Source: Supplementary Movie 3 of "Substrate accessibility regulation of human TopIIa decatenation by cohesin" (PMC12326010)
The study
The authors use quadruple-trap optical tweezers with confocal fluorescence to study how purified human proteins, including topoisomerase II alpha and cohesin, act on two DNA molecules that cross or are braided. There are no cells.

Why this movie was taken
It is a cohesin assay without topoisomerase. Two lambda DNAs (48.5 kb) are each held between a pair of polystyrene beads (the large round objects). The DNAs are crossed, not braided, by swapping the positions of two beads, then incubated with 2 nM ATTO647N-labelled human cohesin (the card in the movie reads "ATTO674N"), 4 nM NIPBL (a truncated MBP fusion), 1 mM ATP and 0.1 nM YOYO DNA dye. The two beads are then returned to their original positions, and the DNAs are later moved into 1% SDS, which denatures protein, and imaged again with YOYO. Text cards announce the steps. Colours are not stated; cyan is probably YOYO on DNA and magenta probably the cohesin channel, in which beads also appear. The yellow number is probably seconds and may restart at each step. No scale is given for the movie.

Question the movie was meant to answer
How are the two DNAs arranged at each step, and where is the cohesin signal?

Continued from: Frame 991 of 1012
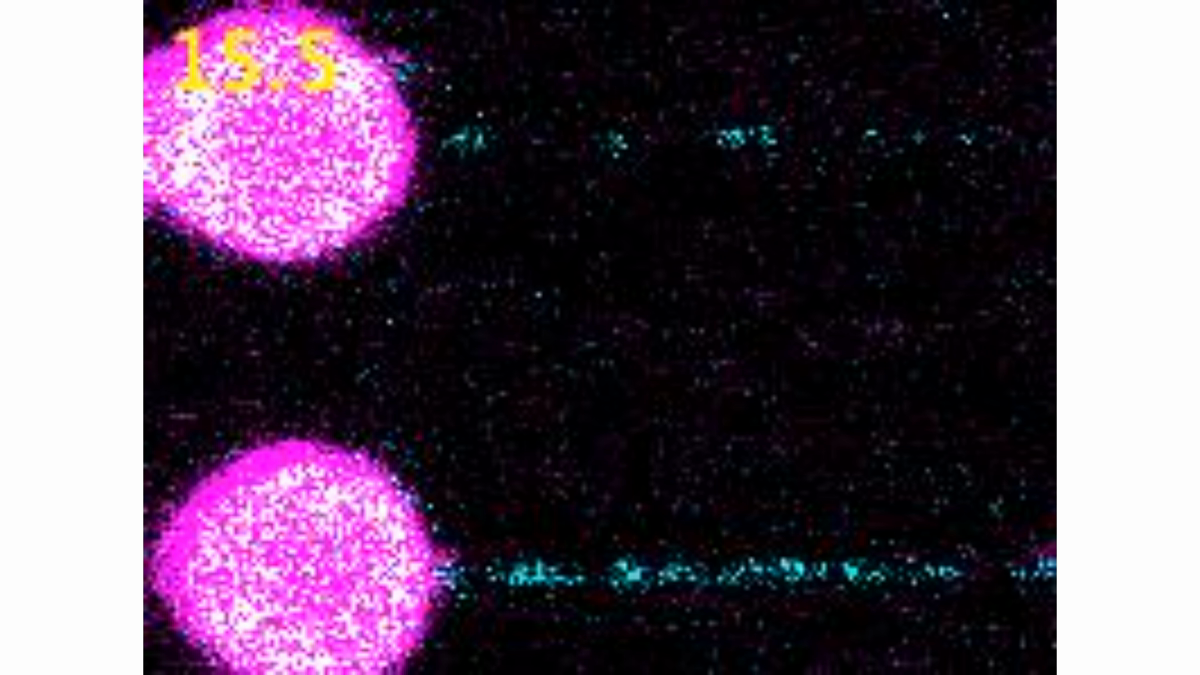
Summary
Cohesin, with NIPBL and ATP, probably linked two crossed DNAs through a small protein-dependent junction. In step 1 (0–49.6 s; frames 61–394), cohesin bound mainly along the arms of the slack duplexes. As bead movement drew them out from 21.7 s, weak cohesin signal appeared at or near the crossing at 37.2 s and again at 43.4–49.6 s, most clearly at 46.5 s. After the move to buffer and uncrossing (step 2, clock restarted, 0–6.2 s; frames 556–616), the DNAs did not part: their arms still met at one cohesin spot.

In step 3, the junction was intact at 0.0 s (frame 694), probably before SDS arrived, and was lost from view during the 3.1 s scan. DNA and cohesin signals were both absent by 6.2 s. Restaining in step 4 (frame 856) showed two separate DNAs. They were then stretched independently by 15.5 s (frame 991), as expected if SDS had broken a protein link and left both duplexes intact.

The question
The movie answers this clearly for the main arrangements, and partly for mechanism. The DNAs are crossed in step 1 (frames 61–394), with cohesin on the arms and later near the crossing. After uncrossing they are still joined, with cohesin at the junction (frames 556, 616 and 694). After SDS and restaining they are separate, with no cohesin focus between them (frames 856–991).

This fits a cohesin bridge and argues against entanglement; in the study's Supplementary Movie 4, braided DNAs still cross after SDS. The release itself was not resolved, because DNA signal vanished in SDS. The movie cannot distinguish entrapment of both DNAs from direct binding, count the complexes, or show that ATP or NIPBL is required. In other work, cohesin bridging needed the loader and, for yeast cohesin, ATP hydrolysis (PMC6881171).

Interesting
First, most arm spots were not evident in the buffer scans, while the junction spot remained; two arm spots then appeared in the 0.0 s scan of step 3. Contact with two duplexes may stabilise cohesin, or arm complexes may have bleached, moved or gone out of focus. Confidence is low with one pair of DNAs; comparing dwell times and bleaching steps on arms and junctions across many pairs would test this.

Second, cohesin signal at the crossing became evident only as slack was removed, and one inner spot was near the crossing at 43.4 s after fading from its earlier place. It could have slid there, been carried by DNA, or been replaced by new binding. Yeast cohesin already loaded on one DNA could not capture a second segment, and bridges formed in about one step where duplexes touched (PMC6881171), which would favour direct capture at the crossing. Confidence is low; faster tracking on crossings held at fixed tension, after washing out free cohesin, would separate these.

Third, spot spacing gave no clear sign of loop extrusion despite ATP: one pair moved about a fifth closer on slack DNA, which refolding can explain. Bridging may not need extrusion, which stalls near 0.15 pN for human cohesin (PMC10132984). Confidence is low because few spots were followed under changing tension. Extrusion-deficient or ATPase-mutant cohesin, or omission of ATP or NIPBL, would test this.

